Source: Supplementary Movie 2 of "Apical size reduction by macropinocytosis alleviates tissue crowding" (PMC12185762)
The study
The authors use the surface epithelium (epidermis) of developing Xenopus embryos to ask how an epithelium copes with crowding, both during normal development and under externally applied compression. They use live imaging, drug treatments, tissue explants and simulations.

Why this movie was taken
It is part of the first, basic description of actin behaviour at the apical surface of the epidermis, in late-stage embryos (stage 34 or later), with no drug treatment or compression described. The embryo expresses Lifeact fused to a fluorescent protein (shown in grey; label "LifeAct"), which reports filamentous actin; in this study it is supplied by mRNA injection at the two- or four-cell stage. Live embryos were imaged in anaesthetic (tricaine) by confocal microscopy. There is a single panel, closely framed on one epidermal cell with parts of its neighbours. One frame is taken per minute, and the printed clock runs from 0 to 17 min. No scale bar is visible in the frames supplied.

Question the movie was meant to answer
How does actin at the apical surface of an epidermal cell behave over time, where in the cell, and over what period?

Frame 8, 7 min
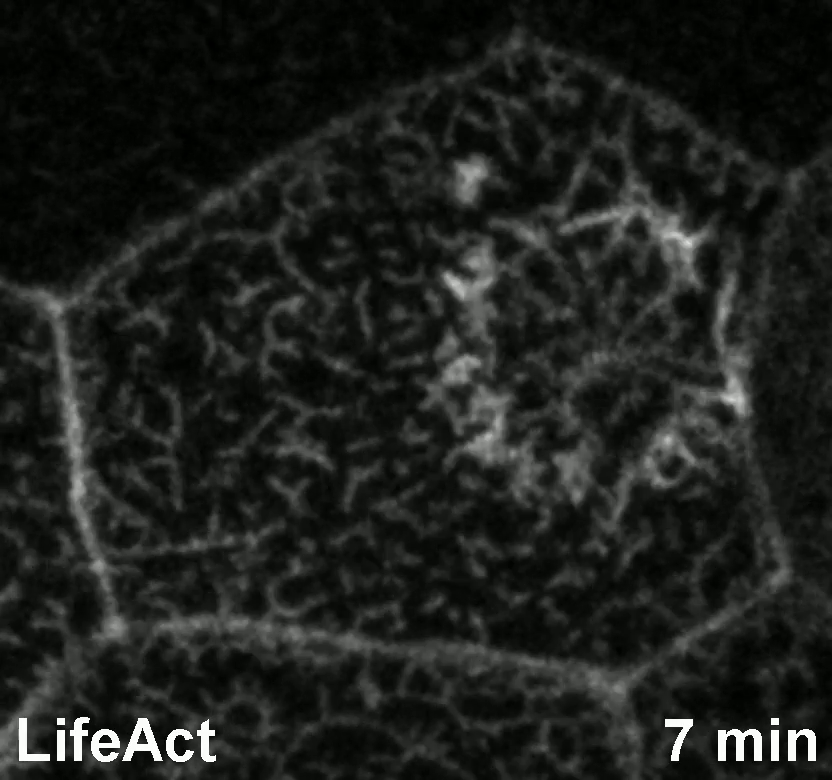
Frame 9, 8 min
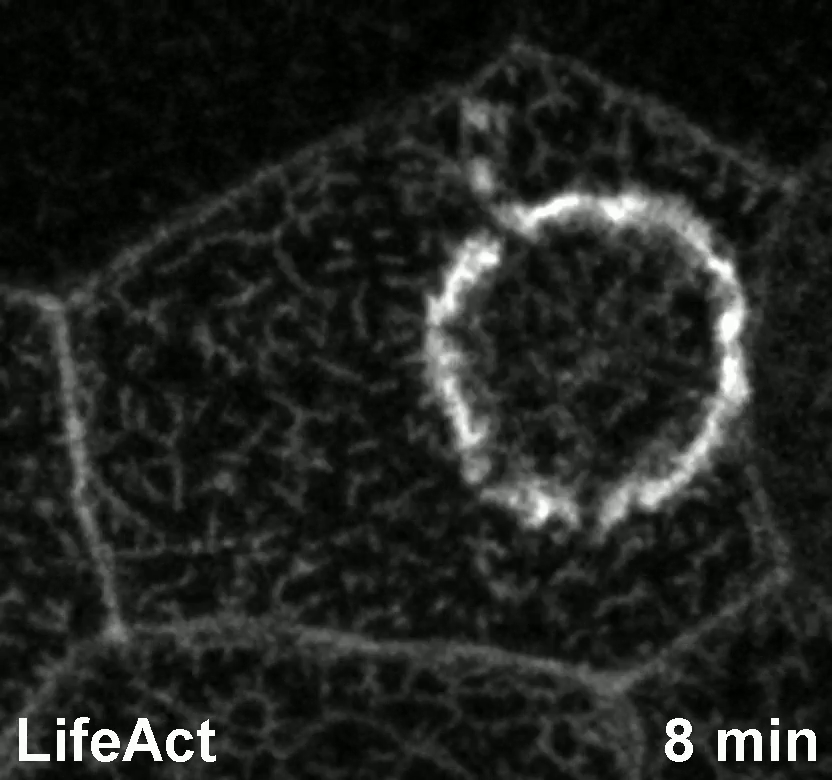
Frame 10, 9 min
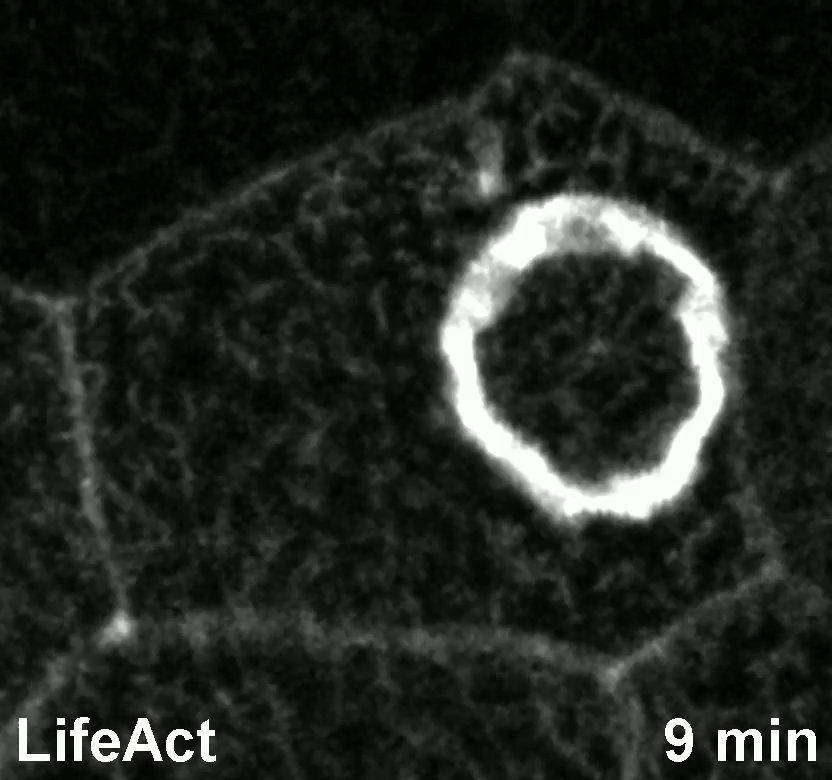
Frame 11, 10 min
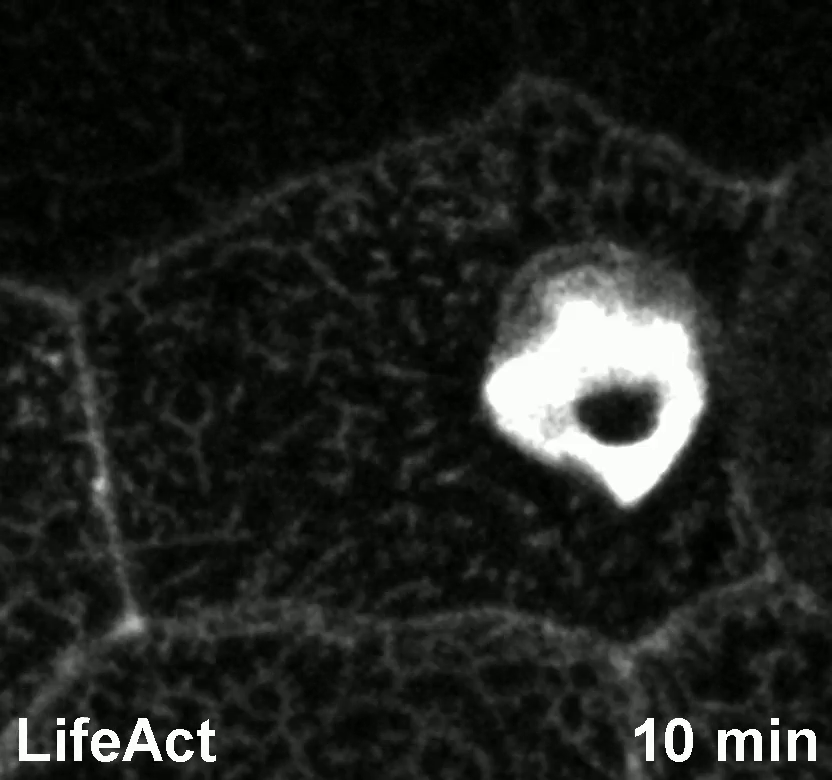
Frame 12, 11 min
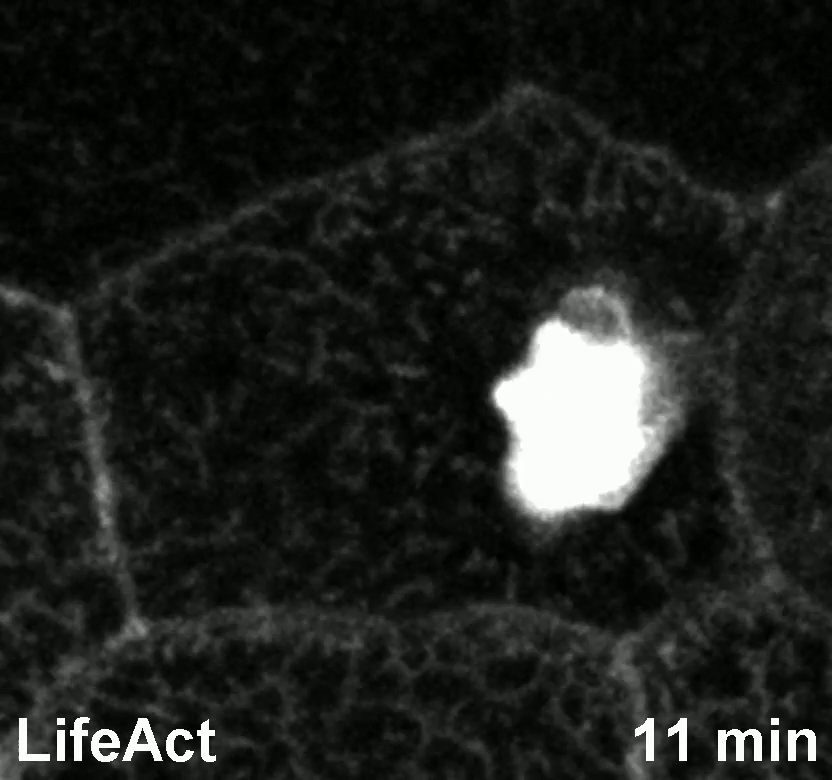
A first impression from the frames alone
Cell-wide medial F-actin dims while the ring and focus exist, then recovers as the focus empties. Seen: the distant mesh fades as the ring fills, is lowest around closure and compaction, begins returning at frame 14 and is restored by frame 17. The lower neighbour changes much less. Known: actin networks sharing one cytoplasm can compete for limited monomer. Inference: one macropinocytic event may temporarily thin the whole apical cortex, which could soften the cell and limit it to one event at a time. Lifeact titration by the dense ring, or a focus change, could imitate part of this.

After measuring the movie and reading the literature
Whole-cell actin label fades during each gulp
In 17 of 20 measured events, when a frog skin cell built a large actin ring to gulp fluid and membrane, the actin label over the rest of that cell's surface dropped for a few minutes while its neighbours' did not; whether the actin itself thins or only the label moves is not settled.

The decisive tests, a second F-actin reporter, a Lifeact dose series and measured phalloidin, could not be run. What follows is firm for the Lifeact signal and tentative for actin itself.

A skin cell of the late Xenopus embryo gulps fluid and membrane by raising an actin ring that closes to a plug. The first reader noticed that the mesh elsewhere in that cell fades meanwhile. It does. Away from the ring, Lifeact falls from about 28 to 15.6 grey levels by frame 12, starts back at frame 14 and is restored by frame 16; the left neighbour stays at 22-25. The cell's borders dim too in this one event. The lower neighbour drifts down throughout and is a poor control.

The dip appears in 17 of 20 events measured. In Movie 3 it is 13 of 13: hosts fall to 0.72 +/- 0.04 of their own level, against 0.97 +/- 0.055 for 597 non-host cell-windows, and the ten followed long enough return to 0.94-1.07. In two of these events another cell fell as far. Movie 4 gives 16.7, 9.4, 17.6, with host myosin signal flat near 22, which argues against a focus shift, although three of four neighbours' myosin rose meanwhile. In Movie 7 only DMSO and cyclodextrin show it; three drug panels do not.

Two readings survive: F-actin really thins, or only the probe is drawn to the ring. Many branches dim in place, which fits either, while the pattern also changes. Phalloidin, added after fixation, is the better witness: two of four hosts in Fig. 1a look darker, two early ones do not, and one in Fig. 2a is unclear. That is two of five, by eye. Cell area does not predict the loss, as pool-sharing would, and the dependence on expression hinges on the assumed background. I give true loss by this route about 50%, probe titration alone about 38%. Competition, cell-wide signalling, softening and one-gulp-at-a-time are all untested.

Figs 1-3 were viewed; Fig. 3a shows the darkening, but I found no statement or plot of it in the passages read. Figs 4 and 5 remain unopened. The nearest paper opened, PMC5481797, reports cortical actin loss inside circular ruffles of cultured cells. What remains new is a reversible drop outside the ring, across the host cell of a living epithelium. It is a new case of a known kind, after a short literature search.

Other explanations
1) Lifeact titration only, mesh F-actin unchanged: about 38%. For: very bright ring, finite probe dose, many branches appear to dim in place, rho 0.83 with background 9. Against: 2 of 5 phalloidin hosts darker. Correlation with expression is absent at background 0-6, so the dose proxy decides nothing.
2) Cell-wide signalling (calcium, Rho, PI3K) disassembling cortical actin without competition: about 8% as sole cause if counted separately from pool competition; it would also be a true F-actin loss. The lack of area dependence fits it at least as well as competition. No sensor data.
3) Focal shift or doming of the host: under 5%. Against: fine mesh still resolved, host myosin signal flat, cell-shaped recurrence. In its favour: 3 of 4 neighbours' myosin rose 11-25% in that interval while the host's did not, so a small part of the fall could be focus; medial myosin haze may also be less focus-sensitive.
4) Bleaching, gain or detector shadow: under 2%. Against: recovery and cell-bounded shape.

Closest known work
Nearest paper opened: PMC5481797 (passages), circular dorsal ruffles in cultured cells with a mass-conserving actin model; stress fibres and cortical actin are depleted INSIDE the ruffle, and the front grows at the expense of that network. Same: ring-shaped macropinocytic actin structure coupled to loss of other F-actin. What is left as new: a transient drop OUTSIDE the ring, over the whole host apex and its borders, in a living epithelium, seen with Lifeact and only suggested for F-actin itself.
Not opened, abstracts only: PMC4961066 (review of competition between actin assembly factors), PMC6586355 (networks on beads share a limited pool in vitro), PMC10152149 (limited monomer pool in microwells), PMC6424563 (medial-apical actomyosin in Xenopus epithelium).
Four searches ran; the two on Lifeact titration and on global depletion during macropinocytosis did not run, so prior reports may have been missed.

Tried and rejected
First lower-neighbour ROI included a junction and drifted; replaced. First Movie 3 segmentation over-split cells; replaced by a clean 69-region one. Dose proxy is background-dependent. Area test does not support pool-sharing. In 4 of 13 Movie 3 events the ring touched more than one cell and the host was taken as the lowest; 9 were unambiguous. In events E6 and E13 some other cell in the field fell at least as far (0.74 against host 0.82; 0.75 against 0.81). Movie 7 failures: GsMTx4 host 45 to 40 while one neighbour fell 94 to 78; NaDeoxy host 37 to 26 without recovery, neighbour also falling; Yoda1 host declines throughout. Mass balance impossible with a saturated ring. A /data/other2 folder I had not opened was left unused.

